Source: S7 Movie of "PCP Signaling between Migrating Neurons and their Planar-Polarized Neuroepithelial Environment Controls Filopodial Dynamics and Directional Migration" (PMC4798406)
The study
The authors make genetic chimeras by cell transplantation between zebrafish embryos and film single facial branchiomotor neurons (FBMNs), which normally migrate from rhombomere 4 to rhombomere 6, to test what the PCP membrane proteins Vangl2 and Fzd3a do in the neurons and in the cells around them.

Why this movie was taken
It is one of a series of donor and host combinations. Here wild type donor FBMNs sit in a live vangl2 mutant host at about 24-30 hours post-fertilization. The donor neurons carry Tg(isl1:mTFP), a membrane-localized teal fluorescent protein, shown as a single grayscale panel; host cells are not labeled with it. Spinning-disc confocal z-stacks (1 µm steps) were taken every 30 s for 15 min; playback is 4 frames per second. No clock, scale bar or orientation is printed in the frames.

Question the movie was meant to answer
How do the membrane protrusions of wild type FBMNs behave over time, in length and in how long each lasts, when the surrounding cells lack Vangl2?

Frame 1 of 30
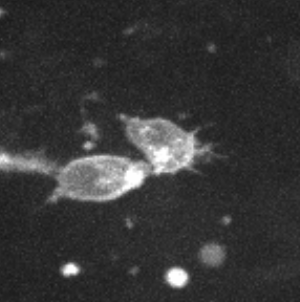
Two wild type facial branchiomotor neurons sit among unlabeled vangl2 mutant neuroepithelial cells, so every process that shows membrane mTFP was made by a donor neuron with its own Vangl2 intact. In a normal embryo these neurons migrate caudally from rhombomere 4 to 6 and trail their axons behind them (PMC2857861), exploring with thin, actin-based filopodia whose extension and retraction probably help choose a direction. Vangl2 and Fzd3a can form complexes across cell contacts, so removing Vangl2 from the surroundings tests whether the environment influences how far these protrusions reach and how long they last.

At this first time point the neurons are already polarized, but differently. One has several fine filopodia clustered on a single face, the longest nearly half a cell body in length, and a short, blunt process at the opposite end. Beyond that blunt end lies a faint hooked strand with a fuzzy swelling, not yet visibly joined to either cell. The other neuron is a smooth oval with a thick process, perhaps its axon, a short spike beside it, and a tapered far end that meets its neighbour. Each holds a bright internal membrane pool, probably Golgi and endosomes, and the dimmer region in the oval cell is probably its nucleus. The bright round bodies nearby are probably donor-cell debris. A neuron can therefore carry filopodia within this host tissue, but a single frame cannot give their lifetimes or the direction of migration.

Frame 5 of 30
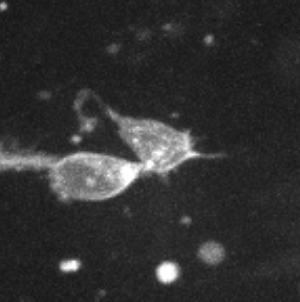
Over these two minutes the neuron with clustered filopodia shifts from several probes to one dominant probe. Several fine filopodia remain on its exploring face for about 90 s, then within the last 30 s all but one shrink to stubs. The survivor reaches about half a cell body and has a thickened, tapered base, where actin bundles are probably being gathered. The same process may have persisted from about one minute, but 30 s sampling cannot exclude replacement. Wild type neurons can therefore both extend and withdraw filopodia while their surroundings lack Vangl2; whether those lifetimes are normal needs the other chimeras.

At the opposite pole the blunt process draws out into a taper continuous with the thin, hooked strand. That strand is therefore probably part of this neuron, perhaps a trailing process or axon. The oval neuron withdraws its spike, leaving a ruffled corner, while its thick process persists. Neither soma clearly migrates, since small shifts are comparable to tissue drift.

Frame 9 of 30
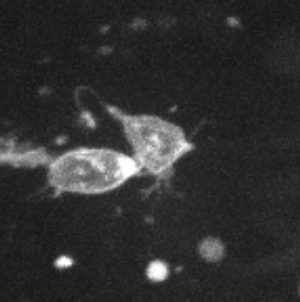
The neuron with clustered filopodia gives up its dominant probe and redirects exploration to a second face, so the earlier narrowing to one process was not a lasting commitment. That filopodium thins but still reaches out for 30 s, then is gone 30 s later, giving it a visible life of roughly 90 s if it was a single process. The blunt tip left behind makes two short spikes and then one fine, oblique filopodium, so this site keeps initiating protrusions.

Meanwhile the face beside the contact with the oval neuron grows from a small tuft, through fine filopodia and a ruffled fringe, into a branched protrusion. Branched actin probably builds the fringe and bundled actin its fingers, though overlapping filopodia could look similar in projection. The oval neuron also re-extends thin spikes from its ruffled corner.

Wild type neurons surrounded by vangl2 mutant cells can thus keep probing in several directions, with neither soma clearly advancing.

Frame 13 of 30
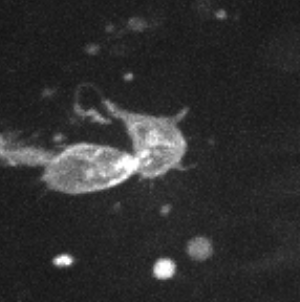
The neuron with several filopodia turns its exploration around again: it dismantles the branched protrusion beside its neighbour while building new filopodia on the face it had largely given up. The branched structure loses its fringe, thins to a few fine strands over about 60 s, and is a stub 30 s later. Branched actin was probably lost first, leaving bundled fingers that then withdrew.

Meanwhile the old blunt tip sends out several fine filopodia, reduced to three by 90 s. The middle one is gone in the next 30 s, the lower one shortens, and the upper one becomes short and thick, perhaps through added actin or merging processes. The face between them rounds up, so no single leading tip holds.

The trailing strand's compact end spreads into a ruffled, elongated tip, strengthening the case that it is a living process, perhaps an axon with a growth cone, rather than debris. The oval neuron keeps only short spikes. Protrusions thus turn over within minutes beside vangl2 mutant cells, without clear soma advance.

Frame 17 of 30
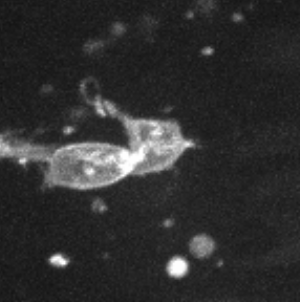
The neuron with several filopodia replaces two competing probes with one, and this time its cell body changes shape too. The lower filopodium is gone within 30 s. The short, thick upper process lengthens for about a minute into a fine filopodium, then is a faint stub 30 s later and gone by the end. Its earlier thickening therefore preceded elongation rather than stabilization, and, like the earlier dominant filopodium, it thinned before it was lost, probably as its actin bundle was dismantled.

As it elongates, the rounded face between the two probes sharpens into a point, sprouts short, frayed protrusions and settles into one compact spike. The soma tapers toward this tip, perhaps because the tip is gripping host cells, although cortical remodelling could do the same; no clear soma advance follows.

The trailing strand's loop narrows as its ruffled end folds back beside the rear taper, possibly touching it. The oval neuron's ruffled corner broadens into a small fringe, while its thick process persists.

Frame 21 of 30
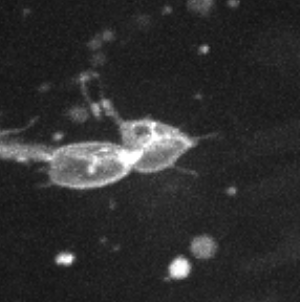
The neuron with several filopodia keeps its pointed tip and builds new filopodia from it, so the tapered shape outlasts any single probe. Its compact spike holds for about 30 s, frays into a short fork over the next minute, then in the last 30 s gives way to one fine filopodium about a third of a cell body long. A tiny spike on the lower flank extends to a similar length in that same step, which suggests rapid actin polymerization and reopens exploration in two directions. The soma's upper corner smooths as the cell becomes more spindle-shaped, probably through cortical remodelling, but its rear does not clearly follow.

The oval neuron's fringe resolves into two thin spikes. A long, curved filament beside its thick process, probably a side filopodium, persists for at least 90 s. The trailing loop lengthens again and sprouts small spikes at its bend, while its folded-back end stays beside the rear taper. Short- and longer-lived protrusions can thus coexist in vangl2 mutant surroundings.

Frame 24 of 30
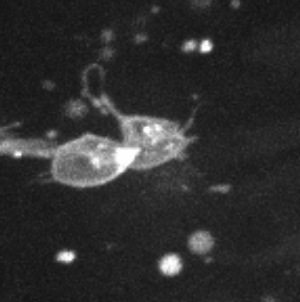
The neuron with several filopodia extends its two new probes, then abandons both and starts a third along another axis. Within 30 s the tip filopodium roughly doubles, to nearly three quarters of a cell body, and the lower one lengthens as a faint strand. Over the next 30 s the tip filopodium shortens, thickens and frays while the lower one bends; 30 s later they are a spike and a stub. Thickening here accompanies withdrawal, perhaps as membrane and actin gather in the shrinking process, so thickness alone does not predict a probe's fate. A small bud near the tip meanwhile becomes an oblique filopodium.

The soma's tip blunts as these probes shorten, so its pointed shape was also temporary. Its internal membrane changes from a band to compact patches, probably through organelle movement or cell rotation.

The trailing strand's folded end closes its gap with the rear taper, apparently touching it. The oval neuron's long side filopodium shortens while its corner spikes persist. Long reach is thus possible beside vangl2 mutant cells, but here it is brief.

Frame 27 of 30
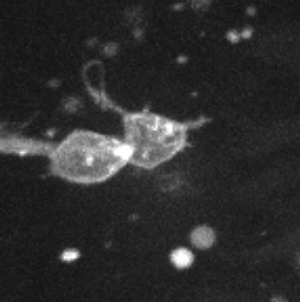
The neuron with several filopodia turns its newest probe into a broader process that briefly recruits the cell body. In the first 30 s the oblique filopodium thickens at its base and bends, with a thin strand arching from its end. Over the next 30 s it becomes a tapered extension continuous with the soma, and the neighbouring tip spike is no longer separate, perhaps merged into it. By the end the soma has rounded and widened behind a narrower process with a frayed end, about 0.4 of a cell body long. The taper could reflect traction on host cells or cortical flow, but again the soma does not clearly advance. Short spikes appear on its upper face and the lower edge draws to a point, so other sites remain active. Fine threads also link the lower edge to a faint, irregular veil beneath it, which could be a thin lamella of this neuron or an out-of-focus process of another donor cell.

The trailing strand's folded end separates slightly from the rear taper before the two align closely, so the earlier apparent contact was not stable. The oval neuron replaces its side probe: the first filopodium fades while a second, longer one grows out nearer the soma, and for about 30 s both are visible. Its soma is now about 15% shorter along its long axis than at the start but no narrower, through cortical rounding or a tilt in the projection. Protrusions beside vangl2 mutant cells thus still change direction and form within a minute.

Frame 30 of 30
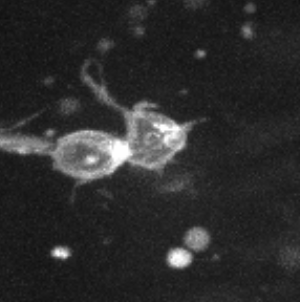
The oval neuron, until now active mainly at the end near its thick process, opens a new site of exploration on its smooth flank. Small bumps appear within 30 s, gather into a ruffled tuft by 60 s, and by 90 s leave one thin, bent filopodium. This suggests a branched actin patch resolving into a bundle. Its second side filopodium shortens, then ends long and distinct, having been visible for about two minutes. The soma keeps shortening into a rounder shape, about a fifth shorter than at the start, and the dim, probably nuclear oval now lies near its centre.

The other neuron thins its frayed process to a fine filopodium within 30 s, and that persists to the end, though shorter. The lower-flank spike beside it is lost in the last step, while the spikes on the upper face become a ruffle and then a curled protrusion. The faint veil below it persists. The trailing loop narrows as its returning limb lies along the rear taper.

Over 15 minutes, wild type neurons beside vangl2 mutant cells keep making protrusions, many lasting only a minute or two. Neither soma advances along its probing axis, but the two have slid sideways past each other by about a quarter of a cell body, through slow movement of one neuron or shear of the tissue. Whether the host shortens or prolongs the protrusions requires comparison with the other chimeras.

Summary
The two wild type neurons explore vangl2 mutant tissue by building and dismantling actin-based protrusions, seen through their membrane mTFP. At 0 min one neuron has clustered filopodia; by 2 min one dominates, by 3 min it is gone, and by 4 min the neuron has built a branched protrusion on a second face beside its neighbour. That protrusion collapses by 6 min as filopodia regrow from the first face. The soma tapers behind one spike by 8 min, its tip filopodium reaches nearly three quarters of a cell body at about 10.5 min, and a new oblique process forms by 11.5 min. The soma narrows into this process at about 12.5 min, then rounds up by 13 min. The oval neuron keeps a thick process, probably its axon, renews short spikes, shortens by about a fifth into a rounder soma, and extends a filopodium from its flank by 14.5 min. Neither soma advances along its probing axis, though the two slide sideways past each other by about a quarter of a cell body. Local actin assembly and disassembly probably drive this turnover, letting the neurons resample their surroundings.

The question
Partly answered. Wild type FBMNs beside vangl2 mutant cells keep extending and retracting protrusions. Most filopodia reach about a third to half a cell body, with a brief maximum near three quarters (frame 22). Many last about 30-120 s: the early dominant probe lasted roughly 90 s if it was a single process (frames 3-6), and the paired probes of frames 21-24 shrank within about 90 s. The oval neuron's side filopodia lasted longer, the first about 4 min (frames 18-26) and a second, separate one about 2 min to the end of the movie (frames 26-30).

Single example movies from the same paper give only a hint. A wild type neuron in a wild type host keeps a blunt protrusion at one site for about 7 min, longer than any probe on the more active neuron here, as would be expected if host Vangl2 helps stabilize protrusions. Vangl2 mutant neurons in a vangl2 mutant host hold a filopodium for at least 5 min, so the short lifetimes here may also depend on the donor's own Vangl2. Sampling every 30 s misses brief events, so few neurons prove neither point, and without a scale bar lengths are only relative. Pooled measurements from matched hosts are needed.

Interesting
1. The trailing process loops back along its own rear taper (frames 17-30). Wild type FBMNs trail their axons behind them as they migrate (PMC2857861), so it could be an axon that lacks directional cues or adheres to itself. I am fairly sure of the loop, but not of its identity or of true contact. An axon marker, 3D imaging and wild type hosts would test this.

2. The oval neuron keeps its brightest membrane pool at the end touching its neighbour, while the other neuron's pool shifts toward its exploring face by frame 30. Cell contact might anchor secretory organelles. However, the wild type neuron in a wild type host also holds a bright pool beside its protrusive face, with no labeled soma against it, so contact is not required. Overlap of the two cells may add brightness here, and the cause is a guess. Golgi and centrosome markers, with ablation of one neuron, would test it.

3. Ruffled patches appear to resolve into fine filopodia in both neurons: a few strands that then withdraw (frames 9-12) and one bent filopodium (frames 28-30). In purified actin, fascin can gather an Arp2/3-branched network into filopodium-like bundles (PMC2538570), so branched actin may be reorganized into bundles here too. I am moderately sure of the sequence, less of the mechanism. Faster imaging with an actin reporter and acute Arp2/3 or formin inhibition would test it.

